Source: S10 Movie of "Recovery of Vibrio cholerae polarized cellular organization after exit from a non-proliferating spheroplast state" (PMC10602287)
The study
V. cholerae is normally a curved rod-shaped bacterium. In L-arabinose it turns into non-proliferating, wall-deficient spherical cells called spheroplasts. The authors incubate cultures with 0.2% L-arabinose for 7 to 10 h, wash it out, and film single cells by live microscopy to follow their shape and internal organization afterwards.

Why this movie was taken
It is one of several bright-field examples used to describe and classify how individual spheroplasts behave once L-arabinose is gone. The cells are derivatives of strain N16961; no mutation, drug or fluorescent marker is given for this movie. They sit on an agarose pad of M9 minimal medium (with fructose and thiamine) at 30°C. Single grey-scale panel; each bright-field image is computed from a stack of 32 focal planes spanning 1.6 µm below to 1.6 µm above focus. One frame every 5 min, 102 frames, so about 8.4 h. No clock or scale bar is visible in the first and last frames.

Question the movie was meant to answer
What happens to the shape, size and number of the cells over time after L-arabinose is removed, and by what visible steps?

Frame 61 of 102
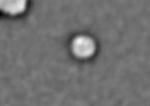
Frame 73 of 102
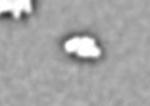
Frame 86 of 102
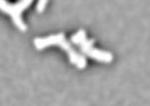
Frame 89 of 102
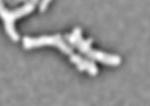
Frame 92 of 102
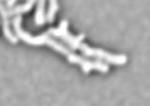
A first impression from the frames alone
Fast early lengthening may mostly redistribute the sphere's volume while envelope area catches up. Seen: a wide sphere becomes arms whose width keeps falling, from thick lobes at frame 76 to clearly thinner arms by 89-92, while summed length rises steeply. Inference: if the sphere is as deep as it is wide and the arms are round in section, a rough geometric estimate from the frames gives a combined arm volume near frame 84 similar to the swollen sphere at frame 64, whereas surface area must rise strongly. The phase the notes call fast growth could then be limited by envelope synthesis, with mass accumulating much more slowly. This would also explain lengthening that looks fast for minimal medium. Display saturation and unknown cell depth make the estimate uncertain.

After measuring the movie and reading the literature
Round bacteria lengthen partly by getting thinner
In all three recovering round cholera bacteria measured, the cells became longer faster than they gained visible area because they narrowed, and if they were true balls their volume grew much less than their length; the movies do not show how deep the cells were or how much mass they made.

Two tests the claim needs cannot be run: cell depth and dry mass. The published image collapses 32 planes and fluorescence was taken at one plane. What follows is outline geometry from three cells.

A wall-deficient Vibrio cholerae sphere can lengthen by making more cell or by turning a fat body into thin arms. In S10 the sphere keeps its size for about four hours, swells from about frame 56, then becomes a lobed body, two daughters and narrow arms. From frame 64 to 89 projected area rises 3.06-fold, width falls from about 18 to 7 pixels, and the length proxy doubles every 43 min against 72 min for area. With round sections, volume rises 1.5-fold (1.32-1.64). Clipping is heavy in the middle, but unclipped frames and an edge contour at the end points agree, and synthetic shapes are recovered.

In 3 of 3 cells without engulfment (S10, S8, S9) the body narrows and area outruns round volume: 3.06 against 1.5, 4.8 against 2.3, 2.9 against 1.2. The stronger statement, that volume is mostly redistributed, holds in 2 of 3. S8 more than doubles its volume in 135 min, so growth there is real. The length proxy is area over width, so part of the contrast is definitional; skeleton lengths are noisy but point the same way.

The main opposing reading is a flattened sphere. At half depth, S10 volume would triple, doubling every 79 min, and S10's area doubling of 72 min resembles the 68 min of S8's late footprint. S9's late footprint gave 122 min, so the normal rate is uncertain. Contrast was equal in spheres and rods, which does not support a deep sphere, although the image may not report depth.

That envelope synthesis limits the phase while mass lags is untested, and the data conflict. In S10 estimated surface keeps nearly the same pace (122, then about 99 min); in S8 it speeds up on reshaping (my arithmetic). S1 YGFP rises at least as fast as area, but is clipped and Plac-driven. Published work finds surface follows mass in E. coli and B. subtilis.

The source paper shows thinning arms in Fig 1C and reports less volume increase when the Rod-complex is inhibited, without measuring this phase in the passages read. The nearest paper opened, PMC8009875, already states that spheroplasts raise SA/V in outgrowth. What is left is a small single-cell case in another spheroplast system. Three-dimensional membrane imaging or quantitative phase would settle it.

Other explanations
1. Flattened spheroplast, ordinary volume growth (about 25%). For: S10 area doubling 72 min against S8 late footprint 68 min; depth/width about 0.5 removes the effect; bright-field contrast per texture SD is nearly equal in sphere and rods (16.8 at frame 64, 16.3 at 88), though not shown to be depth-linear. Against: needs a sphere only about as deep as a late rod. Not excluded.
2. Envelope-limited growth with lagging mass, the reader's mechanism (about 15%). For: Rod-complex block reduces volume increase in the paper; the one mecillinam cell opened (S17) grows slowly, 472 to 1781 px in about 23 h; S8's estimated surface speeds up on reshaping (sphere area doubling about 255 min in frames 50-60, surface about 70 min in 61-88; my arithmetic on). Against: in S10 surface pace changes little (122 then about 99 min); S1 YGFP sum rises x5.4 while area rises x4.4, frames 43-91, a poor mass proxy (clipped, Plac, possibly rescaled).
3. Surface follows mass and narrowing concentrates the cytoplasm (about 35%; compatible with the main explanation). For: published in other bacteria. Against: no mass data here; contrast does not rise as arms thin.
4. Segmentation or clipping artefact: below 5% for the direction; the amount does move with threshold.

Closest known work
Nearest: PMC8009875 (passages opened). It measures SA/V as rods, V. cholerae included, leave stationary phase, and states that wall-deficient spheroplasts showed increased SA/V during outgrowth, surface limited only by lipid synthesis. Same: surface outpaces volume in outgrowing spheroplasts. Left as new: the single-cell sphere-to-rod course in L-arabinose V. cholerae spheroplasts (3 cells), under an assumed round section.
PMC9437589 (passages opened): B. subtilis surface follows dry mass; density falls as width rises; neither envelope pathway solely limiting. Not spheroplasts.
PMC10350831 (passages opened): E. coli surface growth follows mass, not wall insertion; V. cholerae also tested. Argues against a simple wall limit.
PMC6463199 (passages opened): E. coli giant protoplasts regain rods; relates division to volume, no surface-volume course in the passages read.
PMC6742476 (abstract only): surface-to-volume scaling in walled rods.

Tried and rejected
Contrast against agarose texture as depth ruler: constant 15-20 in S10, not shown depth-linear. S1 YGFP as mass proxy: clipped, Plac, late plateau. Edge segmentation in thick lobes leaves holes (S10 frames 68-80, S8 64-73, S9 25-43), so only end points used. Fixed 50% threshold in S9 shows volume falling (3964 at frame 19 to 3228 at 49), at least partly because pieces are lost. S10's own late growth: merges with neighbour from frame 90 and leaves the field. S29 chambers: viewed only. My earlier draft said surface pace is steady and that volume slows in general; S8 contradicts both, so both were narrowed.

